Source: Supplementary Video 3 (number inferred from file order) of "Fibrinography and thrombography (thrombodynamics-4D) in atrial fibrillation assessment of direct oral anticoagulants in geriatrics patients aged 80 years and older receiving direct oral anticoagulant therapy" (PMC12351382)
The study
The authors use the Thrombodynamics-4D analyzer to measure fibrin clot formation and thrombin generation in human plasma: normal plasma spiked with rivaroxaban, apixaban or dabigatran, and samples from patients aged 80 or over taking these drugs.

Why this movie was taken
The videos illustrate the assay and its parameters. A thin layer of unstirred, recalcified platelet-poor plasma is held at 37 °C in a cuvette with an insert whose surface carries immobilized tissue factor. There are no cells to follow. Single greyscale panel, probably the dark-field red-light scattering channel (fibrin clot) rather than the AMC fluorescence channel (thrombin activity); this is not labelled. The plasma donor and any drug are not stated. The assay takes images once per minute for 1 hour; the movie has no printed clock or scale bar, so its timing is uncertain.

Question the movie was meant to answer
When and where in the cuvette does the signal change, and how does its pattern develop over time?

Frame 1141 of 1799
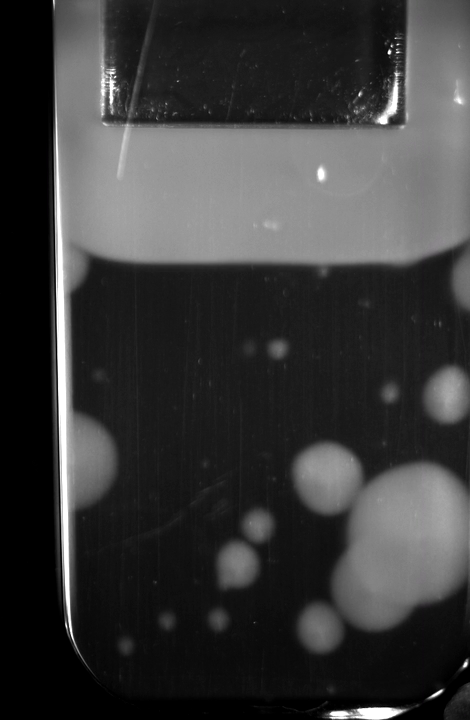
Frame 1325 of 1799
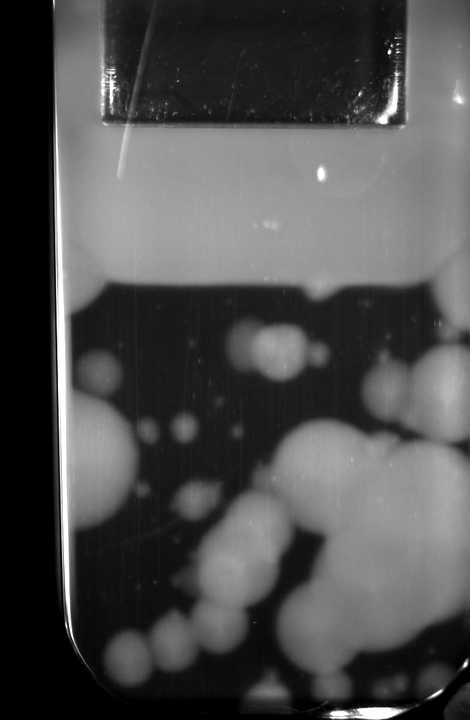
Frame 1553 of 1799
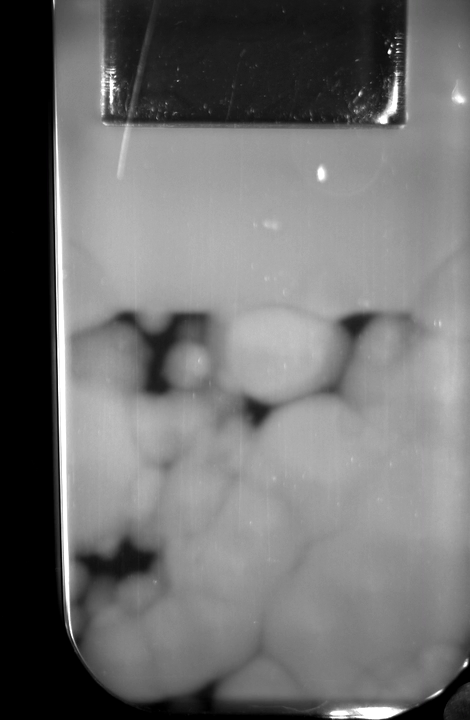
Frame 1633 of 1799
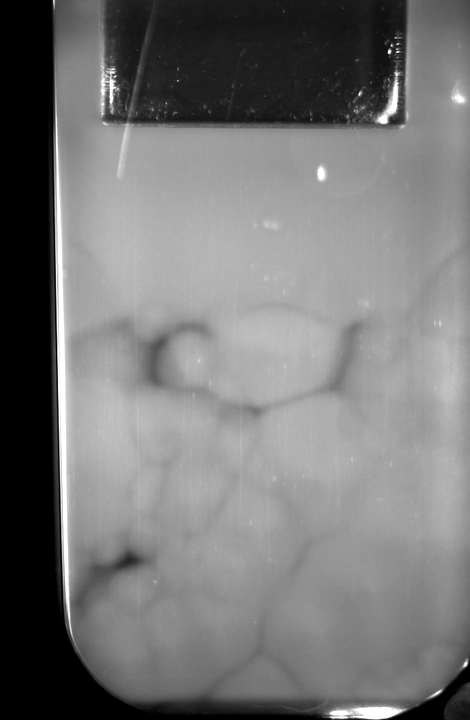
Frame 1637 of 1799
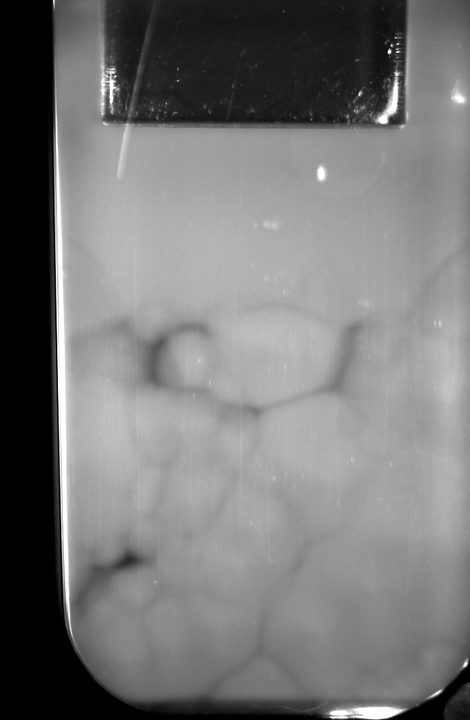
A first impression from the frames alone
Two kinds of spontaneous clot: fixed ones stay dim as they widen, drifting ones become bright. Seen: two clots start close together at nearly the same time. The bright one sinks and shifts sideways until about frame 1181, then stops. Its dim neighbour holds its place from first appearance and stays far dimmer through frame 1386, although it widens at a broadly similar rate. A second dim clot near the side wall also appears fixed. Inference: dim clots may start on a cuvette face and spread as thin sheets or caps, while bright ones start in suspension and fill the layer from mid-depth. The notes treat dimness and drift separately; their association suggests two seed classes, surface activation and suspended procoagulant particles. A simple hemisphere should have thickened and brightened by frame 1386, so the persistent dimness is not fully explained. Lower fibre density or uneven illumination through the depth are alternatives. Only a few clots support the link.

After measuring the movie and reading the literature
Dimmest plasma clots are mostly ones that stay put
In three plasma samples from one patient, 14 of 31 spontaneous clots that stayed put, but none of 59 that drifted, brightened at less than two-thirds of the usual rate as they widened; the other stationary clots overlapped the drifters, and why is not known.

Depth decides this question and these single-view movies do not show it, so the proposed two kinds of seed cannot be tested here. What can be checked is motion, size and brightness.

The pair is real. The bright focus drifts about 10 px sideways and 16 px down before it is held; the dim neighbour and the dim side clot move about 1 px or less by the same radius, with half the scatter or less. Two details fail. The dim neighbour appears 60-80 frames later, and it is not persistently dim: its site brightens steadily and ends level with the bright one, 158 against 159.

I tracked 102 isolatable foci away from the side walls in three videos. Scatter gained per unit radius was below 0.65 of the drifter median in 14 of 31 fixed foci, 1 of 12 intermediate and 0 of 59 drifting. Fixed medians were lower in each movie (p=0.024, 0.007, 0.001). The link is one-sided: 13 of 31 fixed foci overlap the drifters. It also depends on the measure. Scatter at one matched radius differs only in mmc2, and matched-age scatter only in mmc2. In the main movie adjustment for growth time and start frame abolishes the slope effect, and stricter definitions of fixed lose significance. Six 'fixed' foci had moved over 3 px early on. The three videos come from one patient.

My preferred reading, at about 45%, is geometry: a focus held on a front or back face grows as a half-dome and offers half the light path of a sphere. Twelve of 31 fixed foci lie near that half. The first reader's objection, that a hemisphere should have brightened, is met, because the dim clots followed did brighten. Against it, many fixed foci are bright, two are dimmer than half, one is sheet-like, and profile fits and edge blur could not tell shapes or depth apart. Faster spreading with younger fibrin is a serious rival. Nothing separates a wall seed from a particle that settled.

The source paper reports only the time of spontaneous clotting; Figures 1-6, Supplementary Figure 1 and the Discussion contain nothing on individual clots. The nearest work, PMC3909194, favoured activation in the volume because chamber width made no difference. PMC7259734 describes dim, stalled clots at low microparticle dose. What is left as new is a partial association between staying put and low scatter per radius, probably optical and modest in interest. Depth sections, then passivated faces and filtered plasma, would settle it.

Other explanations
1. Faster spreading, younger fibrin (about 25%). For: fixed foci go from r=4 to 6 sooner in all three movies (33 vs 39, 27 vs 31.5, 18 vs 27 frames); adjusting removes the main effect. Against: drift keeps an effect on slope in mmc1 (t=2.6) and mmc2 (t=3.1). In mmc1 scatter at matched age does not differ (p=0.86); in mmc2 it does (p=0.018).
2. Two chemically different seed classes, surface activation versus suspended particles (about 10-15%). For: compatible with a low class confined almost wholly to fixed foci. Against: brightness reports shape and age, not chemistry; a settled particle looks the same; in a published test a wider chamber did not change spontaneous clotting time, argued to mean activation in the volume. Untested here.
3. Sparse fibrin from weak seeds (about 10%). For: dim, early-stopping clots are published at low microparticle dose. Against: these kept growing and their sites ended at full signal, though overlying clots may contribute.
4. Uneven light or collection through depth (about 10%). For: depth unknown. Against: lateral unevenness was divided out; blur did not differ, but blur was not shown to be a depth cue here.
5. Noise, saturation, splicing: unlikely.

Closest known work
PMC3909194 (opened in part), nearest. Same: separate spontaneous clots in the same type of assay; wall versus volume was tested by widening the chamber (0.85 to 2.4 mm, no timing change) and volume was favoured. Differs: bulk timing; no per-clot motion or brightness in the passages read. 
PMC7259734 (opened in part). Same: single spontaneous clots measured; some stay dim. Differs: dimness went with low doses of some microparticles and early stopping, not with staying put. 
PMC12758956 (opened in part): spontaneous clots counted per sample under anticoagulants. 
Left as new: only the per-clot link between staying put and low scatter per unit radius, in 14/31 fixed and 0/59 drifting foci. Searches covered titles and abstracts only.

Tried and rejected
Spearman of vertical drift with scatter at r=6: null in main (0.10, p=0.60) and mmc1 (0.11, p=0.51). Scatter at r=6, fixed vs drifting: null in main and mmc1. Matched-age scatter: null in main (p=0.53) and mmc1 (p=0.86), different in mmc2 (p=0.018). Rank regression for scatter at r=6: drift not significant in main (t=-0.5) or mmc1 (t=0.9), significant in mmc2 (t=2.8). Fitted-radius slope: p=0.16, 0.035, 0.002. Looser cut-off of 3 px in mmc2: slope p=0.11. Profile fit and edge blur: not discriminating. Early front position failed, so no length scale is claimed. A line-shaped clot in mmc2 resembled scratch nucleation but does not follow the visible scratch; not used.

